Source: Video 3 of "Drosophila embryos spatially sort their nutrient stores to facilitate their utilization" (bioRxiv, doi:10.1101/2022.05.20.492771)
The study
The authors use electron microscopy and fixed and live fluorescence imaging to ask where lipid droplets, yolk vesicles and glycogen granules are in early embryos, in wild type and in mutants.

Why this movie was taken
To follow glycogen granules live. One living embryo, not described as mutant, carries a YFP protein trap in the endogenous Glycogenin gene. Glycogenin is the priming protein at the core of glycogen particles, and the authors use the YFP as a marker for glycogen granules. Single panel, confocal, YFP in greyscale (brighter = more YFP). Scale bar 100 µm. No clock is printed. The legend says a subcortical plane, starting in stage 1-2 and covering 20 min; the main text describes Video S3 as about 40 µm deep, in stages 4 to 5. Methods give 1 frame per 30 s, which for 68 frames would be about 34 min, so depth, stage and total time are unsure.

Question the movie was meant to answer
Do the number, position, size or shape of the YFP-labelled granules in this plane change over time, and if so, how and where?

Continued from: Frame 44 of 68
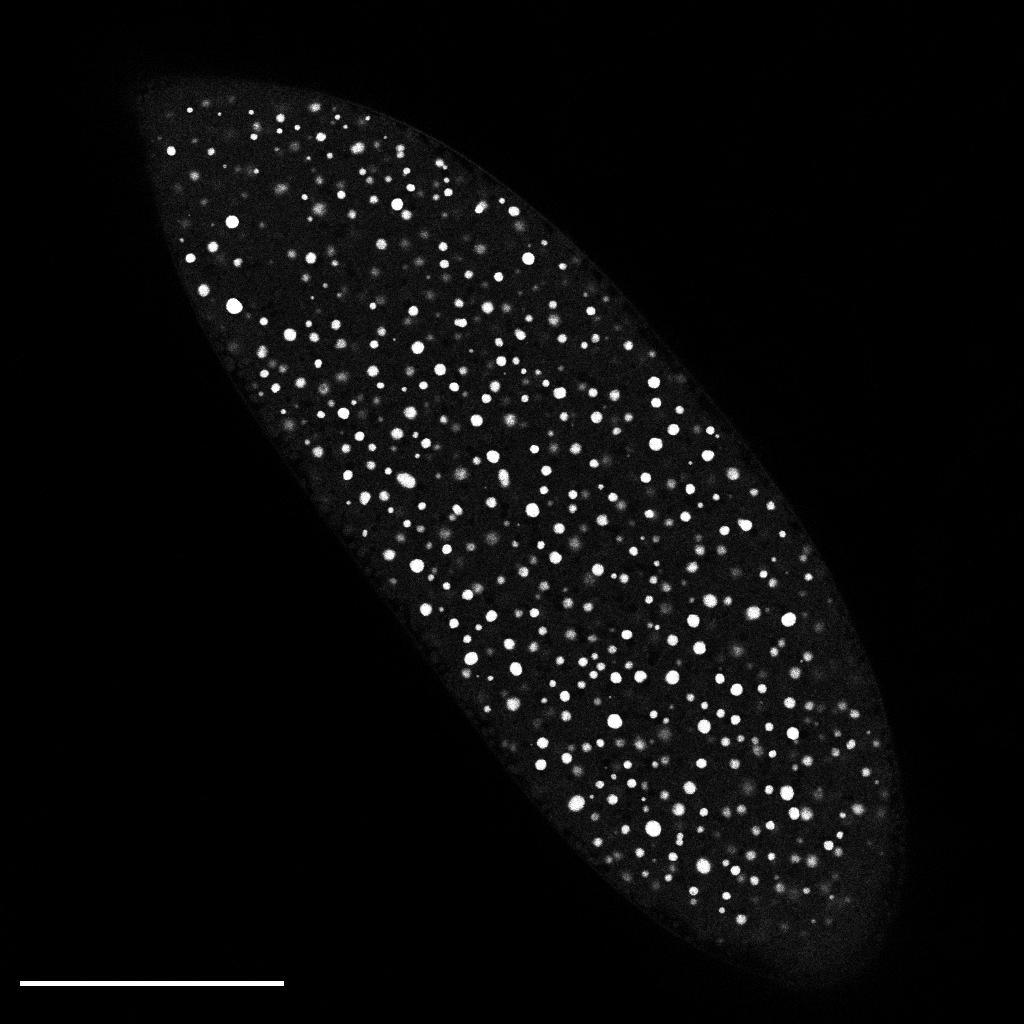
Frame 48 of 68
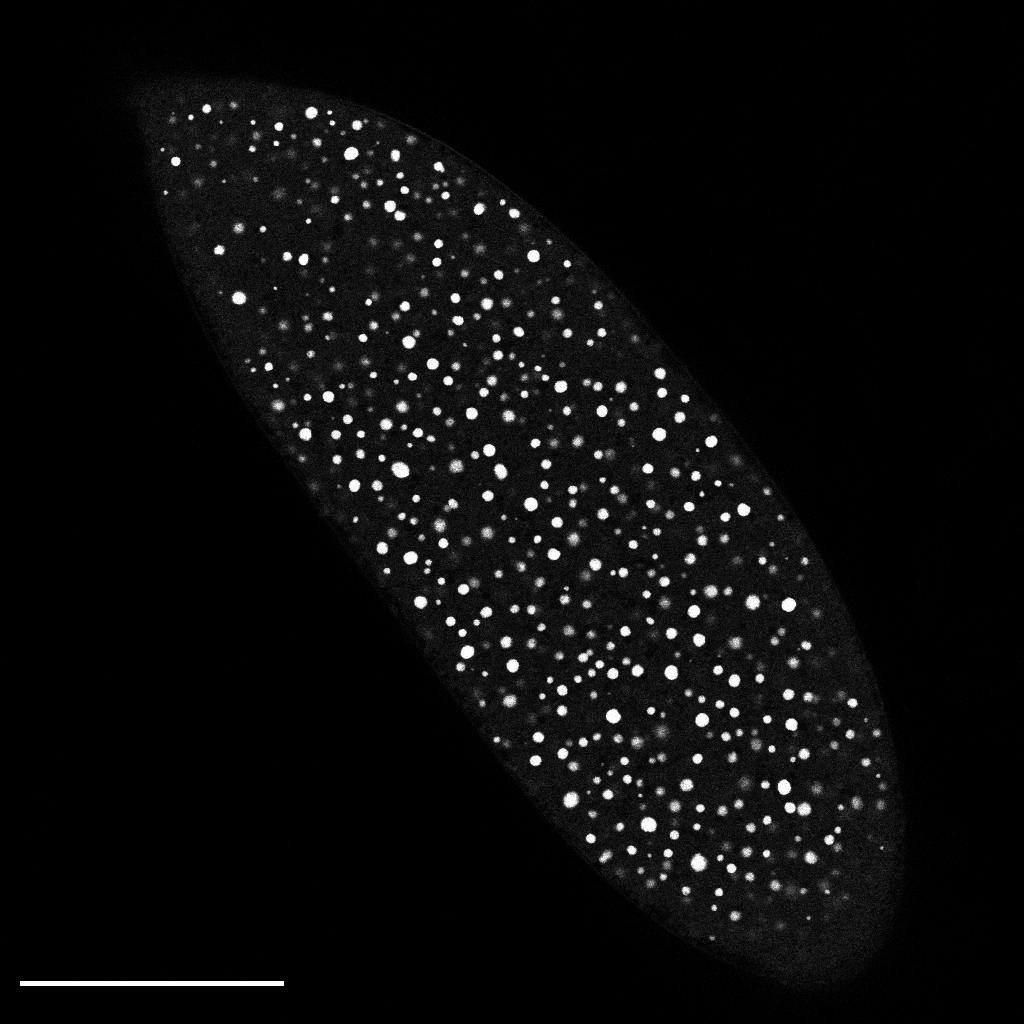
The embryo's interior stalls and then reverses again, so a second flow toward the pointed pole is starting. Granules beside the middle of the flatter flank barely move for two frames, then shift about 1.3 and 3.3 µm per frame, while blunt-half granules follow by 2-3 µm in all and up to 5 µm beside the convex flank. Granules near the pointed tip meanwhile retreat 3-4 µm, so the streams converge there.

The earlier surge began about 30 frames ago, roughly 15 min at 30 s per frame or 9 min if the movie lasts 20 min. Nuclei deep in the embryo divide in under ten minutes per cycle (PMC3616919), so the shorter interval would suit one contraction per cycle and the longer would not. Two onsets cannot establish a rhythm.

Several granules fade along the pointed half's flatter flank while others brighten near the tip's convex side, which fits exchange between depths better than consumption. The mid-embryo doublet has become almost round over about ten frames while keeping its projected area. Rotation would have shrunk it, so slow fusion is the likelier reading.

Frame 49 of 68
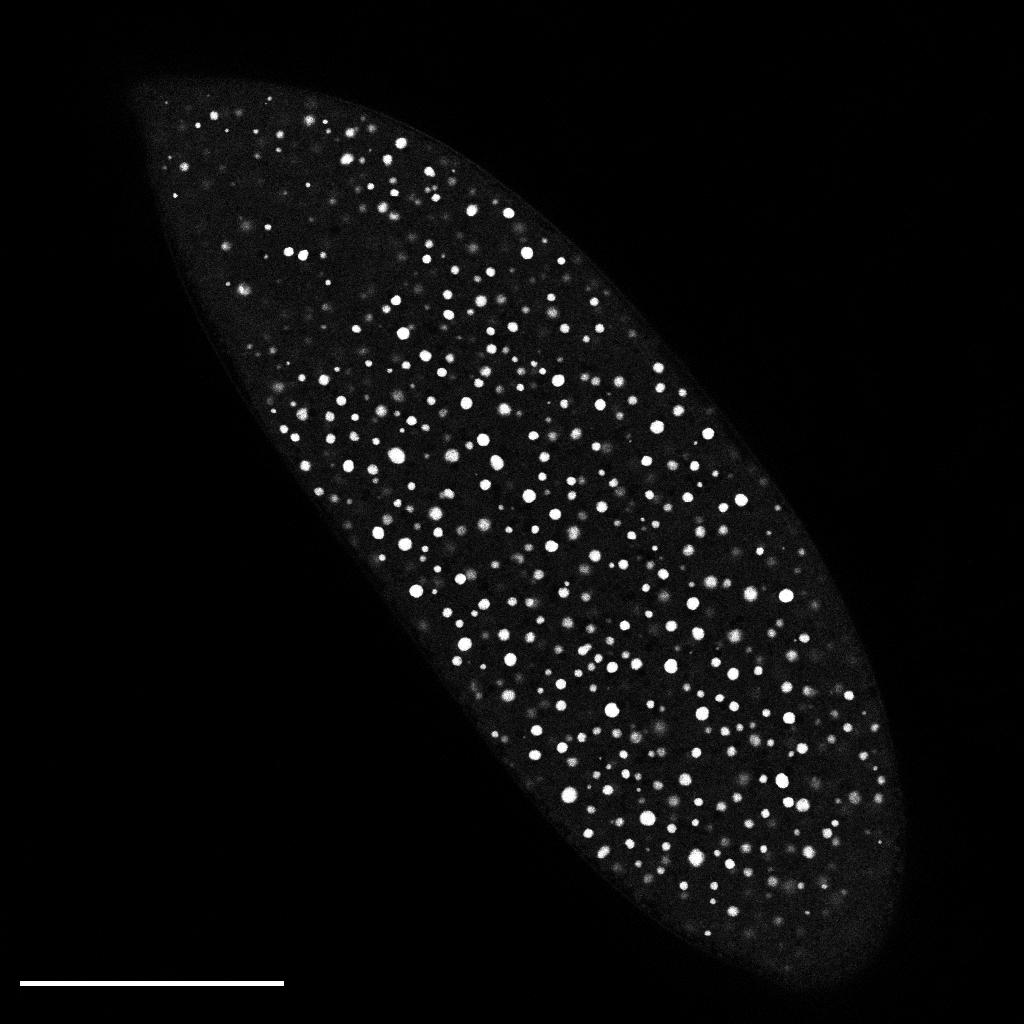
The second surge toward the pointed pole is accelerating as abruptly as the first, and again runs hardest beside the flatter flank. Granules near the middle of that flank travel about 4-7.5 µm in this frame, up from 2-3 µm in the last one. Mid-interior granules cover about 3-4 µm, those near the convex flank 2.5-4 µm and those in the blunt half 2-2.5 µm.

Unlike in the first surge, granules near the pointed tip retreat quickly, about 3-4 µm in this frame, so the two streams meet head-on in the pointed half. Granules beside both flanks there also move 2-3 µm inward, and the cytoplasm's edge draws back slightly at the flatter one. The pointed half is therefore being squeezed, probably by its cortex contracting again.

Several large granules there dim together and the granule-poor area beside the flatter flank widens, while small sharp granules appear along mid-embryo's flatter flank. Cytoplasm is probably leaving the plane where streams converge and entering at that flank, which fits better than glycogen breakdown or synthesis within one frame. The two oval bodies ride along without rounding further.

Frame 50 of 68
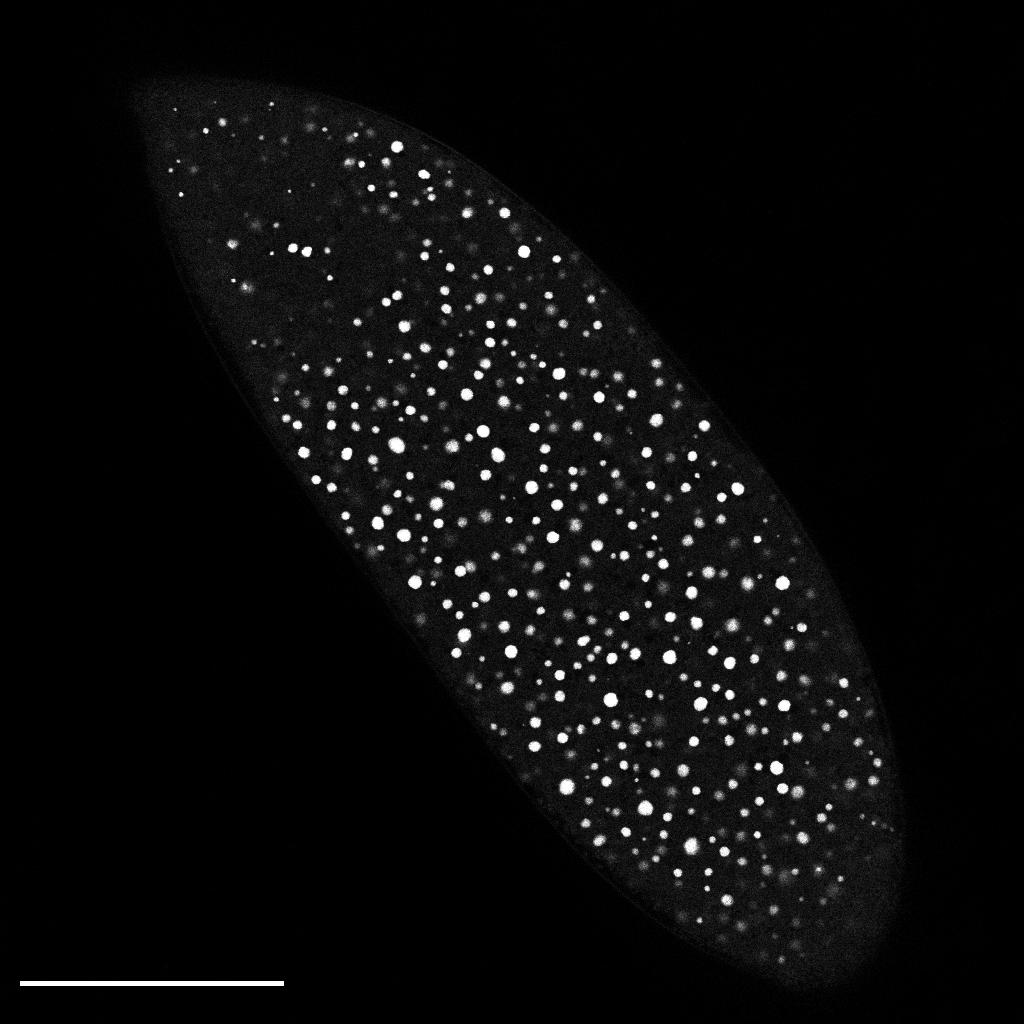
The second surge toward the pointed pole is already weakening where it began, while its reach spreads into the blunt half. Granules beside the middle of the flatter flank travel about 3-4 µm in this frame, down from 4-7.5 µm, whereas blunt-half granules speed up from 2-2.5 to 3-5 µm. Near the blunt tip they follow by about 5 µm, unlike in the first surge, when they edged backward. The cytoplasm's edge keeps drawing back along the pointed half's flatter flank and starts to do so at the blunt end, so cortical contraction is probably spreading there.

Granules near the pointed tip still retreat, about 2-4 µm, so the streams keep meeting in the pointed half. Several large granules there and some at the flatter flank dim together, while a few brighten at the blunt tip, which again fits exchange between depths.

A lumpy touching pair in the blunt half now looks like one smoother oval, while the mid-embryo oval keeps its shape. Fusion, rotation or overlap could explain the change.

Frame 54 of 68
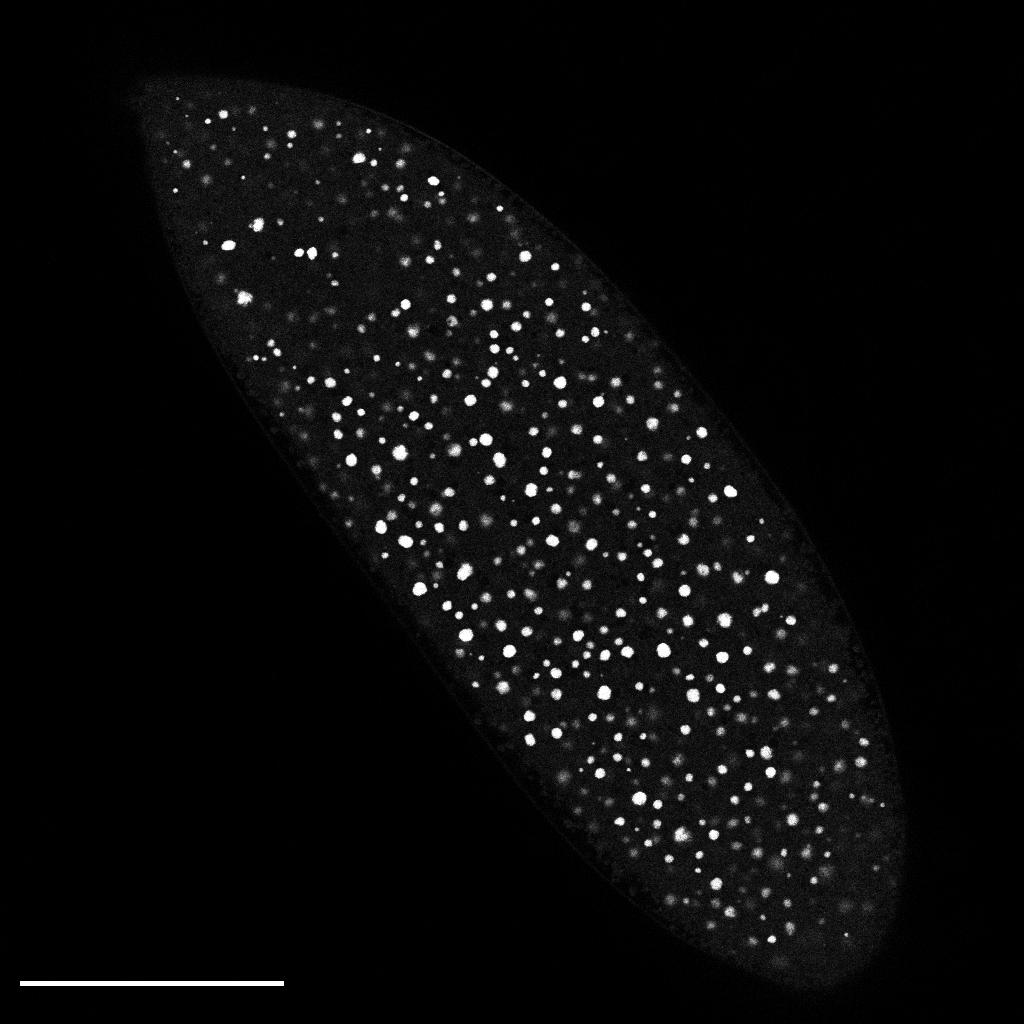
The second surge has died within about three frames, and the cytoplasm's edge now pulls inward along much of both flanks. A narrow dark, mottled margin opens from mid-embryo into the blunt half, wider on the flatter side, between the YFP haze and a thin fixed line that is probably the vitelline envelope. Cortical contraction has therefore probably spread along the embryo rather than simply relaxed. No row of dark nuclei shows in the haze, so the nuclei have probably not yet reached this surface.

Blunt-half granules slow from about 2.5 to 0.5 µm per frame and are almost still by the end. At mid-embryo they stall, then turn toward the blunt pole at roughly 0.5-1 µm per frame. Most of the pointed half moves that way by 2-5 µm in all, so the convergence zone has shifted toward the blunt end, while granules at the very tip slip 2-3 µm back toward their pole.

Granules fade along the flatter flank from mid-embryo into the blunt half, while three faint ones near the pointed tip's flatter side brighten nearly in place, so losses and gains are probably still exchange with other depths. A mid-embryo granule and its dimmer neighbour now look like one elongated body, so fusion or overlap remains possible.

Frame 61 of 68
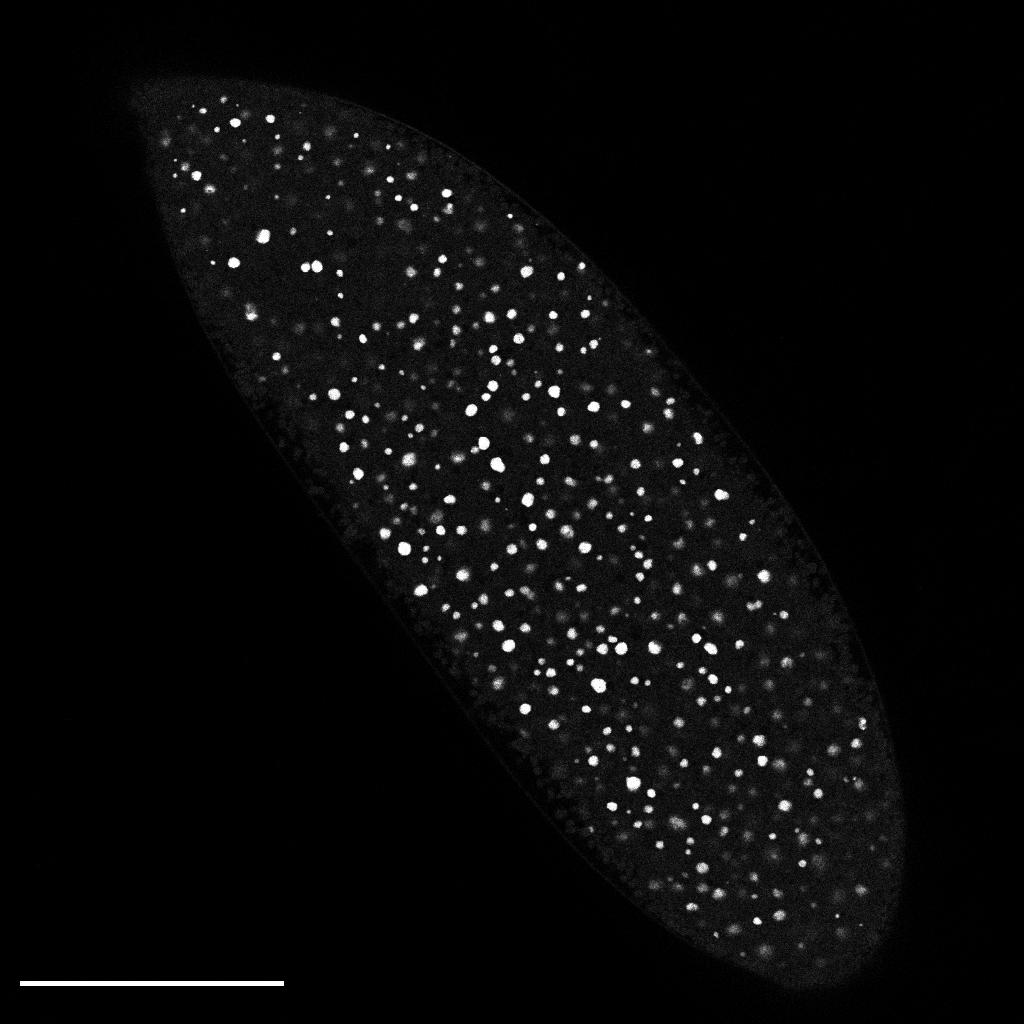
The interior's streams now converge head-on at mid-embryo. Pointed-half granules keep heading toward the blunt pole, about 5-7 µm in seven frames. Blunt-half granules stay almost still for about three frames, then turn toward the pointed pole, covering 4-7 µm and speeding up to about 1.5 µm per frame. Granules near the convex flank also shift inward by 3 µm, so contents are being gathered centrally.

The surface visibly takes part. The YFP-filled cytoplasm withdraws farther from the thin fixed line, probably the vitelline envelope, and most at mid-embryo on both flanks. The gap is almost as dark as the outside, so it may be fluid-filled space, or a YFP-free cortical layer. Round bodies a few micrometres across, about as bright as the haze, lie along the retreating edge. They could be surface bulges or vesicles, but hardly nuclei, which in this study's blastoderm-stage embryo form one regular dark row. Cortical contraction gathering the interior would explain both movements.

Several large granules dim at mid-embryo and beside the flatter flank, probably leaving the plane where streams meet. The mid-embryo oval looks rounder but smaller and dimmer, so it is probably sinking out of focus; a close pair in the pointed half stays distinct.

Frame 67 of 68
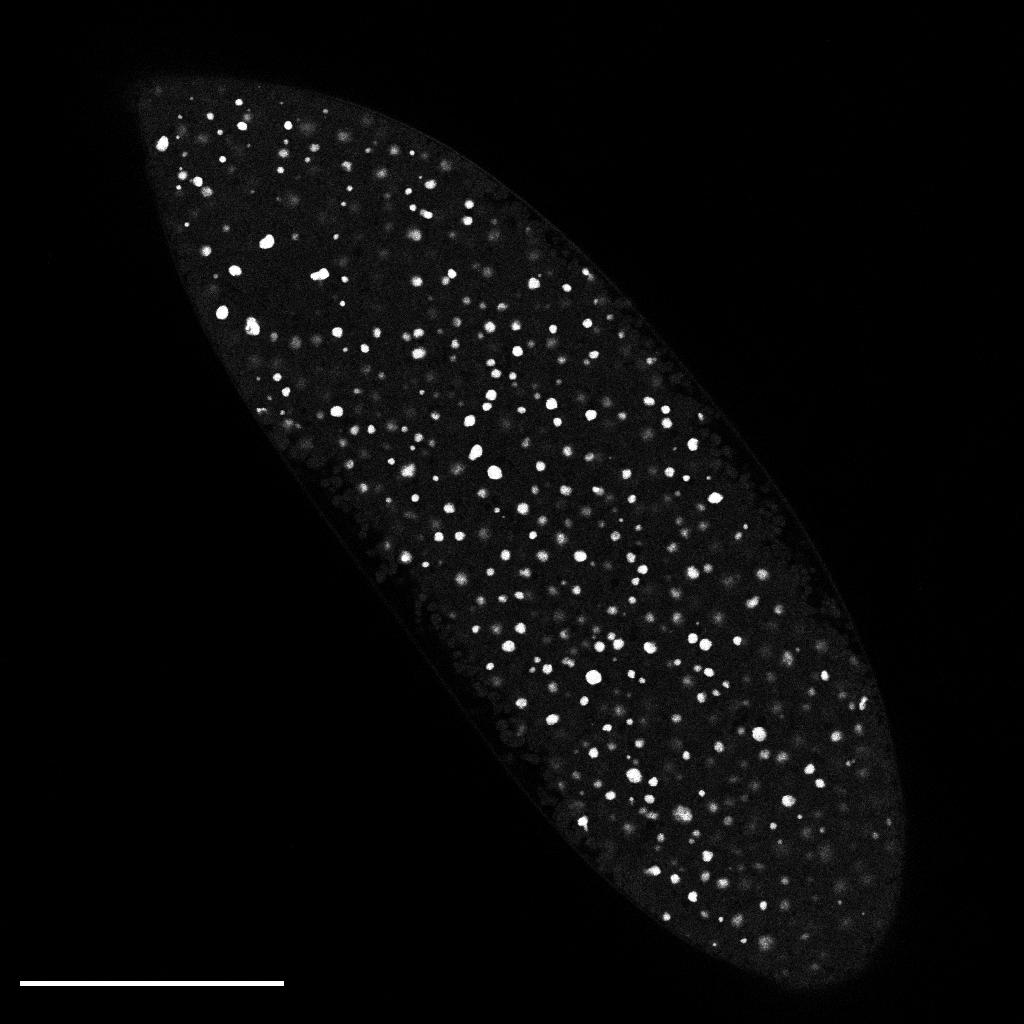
The converging flow keeps going for most of this interval, then nearly stalls in the last frame. Granules in the pointed half shift 3-7 µm toward the blunt pole and those in the blunt half 2-3 µm the other way over six frames. The gap between the cytoplasm and the fixed outer line is widest yet at mid-embryo on both flanks, while it has closed near the pointed pole. The surface is therefore still drawn in around the middle as the flow stops, so the stall does not show that the cortex has relaxed.

The close pair in the pointed half comes into contact and travels as one two-lobed body, without rounding over about five frames. At mid-embryo, a small granule likewise joins a larger one and the pair shortens. Earlier pairs took roughly five frames or more to round, so these may be fusing slowly or only adhering.

Large granules dim or vanish along mid-embryo's flatter flank, while others brighten near the pointed tip and its flatter side, so exchange between depths continues. Haze-bright round bodies line the retreating edge; they may be surface bulges or vesicles. This plane now holds little more than half the separate granules it began with, so glycogen has left it, merged, or both; consumption is not shown.

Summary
The embryo, one large syncytial cell, stores its glycogen in hundreds of granules that drift passively with cytoplasmic flow. No cortical nuclei are seen, which fits the legend's stage 1-2 better than stage 4-5. Times assume 30 s per frame (shorten by about 40% if the movie lasts 20 min). Slow streams first converge on the middle of the convex flank (0-6 min). Flow turns toward the pointed pole at about 6.5-7 min, becomes a surge peaking near 16-17 µm/min at 9.5 min and stops by 11 min. The cytoplasm's surface then draws inward at the pointed half, from about 12 min, and this dent travels toward mid-embryo as the flow reverses and sweeps to the blunt end (15-20 min). A second surge toward the pointed pole (23-25 min) is followed by inward withdrawal of both flanks, central convergence and near-stalling by 33 min. Travelling cortical contraction probably drives the later flows; in other work such contractions drive flow in nuclear cycles 4-6 (PMC10645513). Myosin and nuclei are unlabelled here.

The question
Yes, in this plane. Position: granules move together and reverse direction (frames 14-23, 31-43, 46-50), leaving clear margins where the cytoplasm withdraws. Number: separate granules hold near 630-650 until about frame 14, then fall to about 570 (frame 23), 470 (48) and 360 (67), a loss of some 43%, with small and large ones both thinning in the end. Size: the median rises modestly during the first surge and then drops back, while the largest bodies go from about 5.5 to 6-6.5 µm. Shape: lobed bodies become proportionally commoner at the end, though some pairs round up. Most vanishing granules fade first, so exchange between depths probably explains much of the loss; joining of neighbours accounts for a smaller part. The unchanged haze argues against strong bleaching, but the haze may be partly autofluorescence. Glycogen consumption is neither shown nor excluded.

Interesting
1. Some granules probably fuse like viscous droplets. Two 3.7 µm granules meet mid-interior and become one round 4.9 µm body within about six frames (frames 18-24), and a larger doublet rounds over about ten to fifteen frames at constant projected area (38-53). Late pairs stay lobed for at least five frames. I am fairly sure of the rounding, moderately sure of fusion. Fast z-stacks and photobleaching half a doublet would test it.

2. The dark, mottled margin is a travelling withdrawal of the YFP-filled cytoplasm from a thin fixed line, probably the vitelline envelope. It opens in the pointed half at frames 24-34, moves about 60 µm toward mid-embryo, nearly closes by 46, then returns along both flanks (50-67). Its timing fits contraction pushing cytoplasm ahead of it. I am sure of the recurrence and movement, less sure whether the gap is fluid or a YFP-free layer, and unsure what the round bodies at its edge are. Membrane, myosin and yolk markers would tell.

3. Both surges are strongest beside the flatter flank, where withdrawal is also deepest, and begin about 15 min apart (9 min on the shorter clock, nearer the under-ten-minute early nuclear cycles, PMC3616919). Cortical drive may be asymmetric between flanks. Two events in one embryo cannot establish a rhythm. More embryos of known orientation, and local inhibition of myosin, would test it.

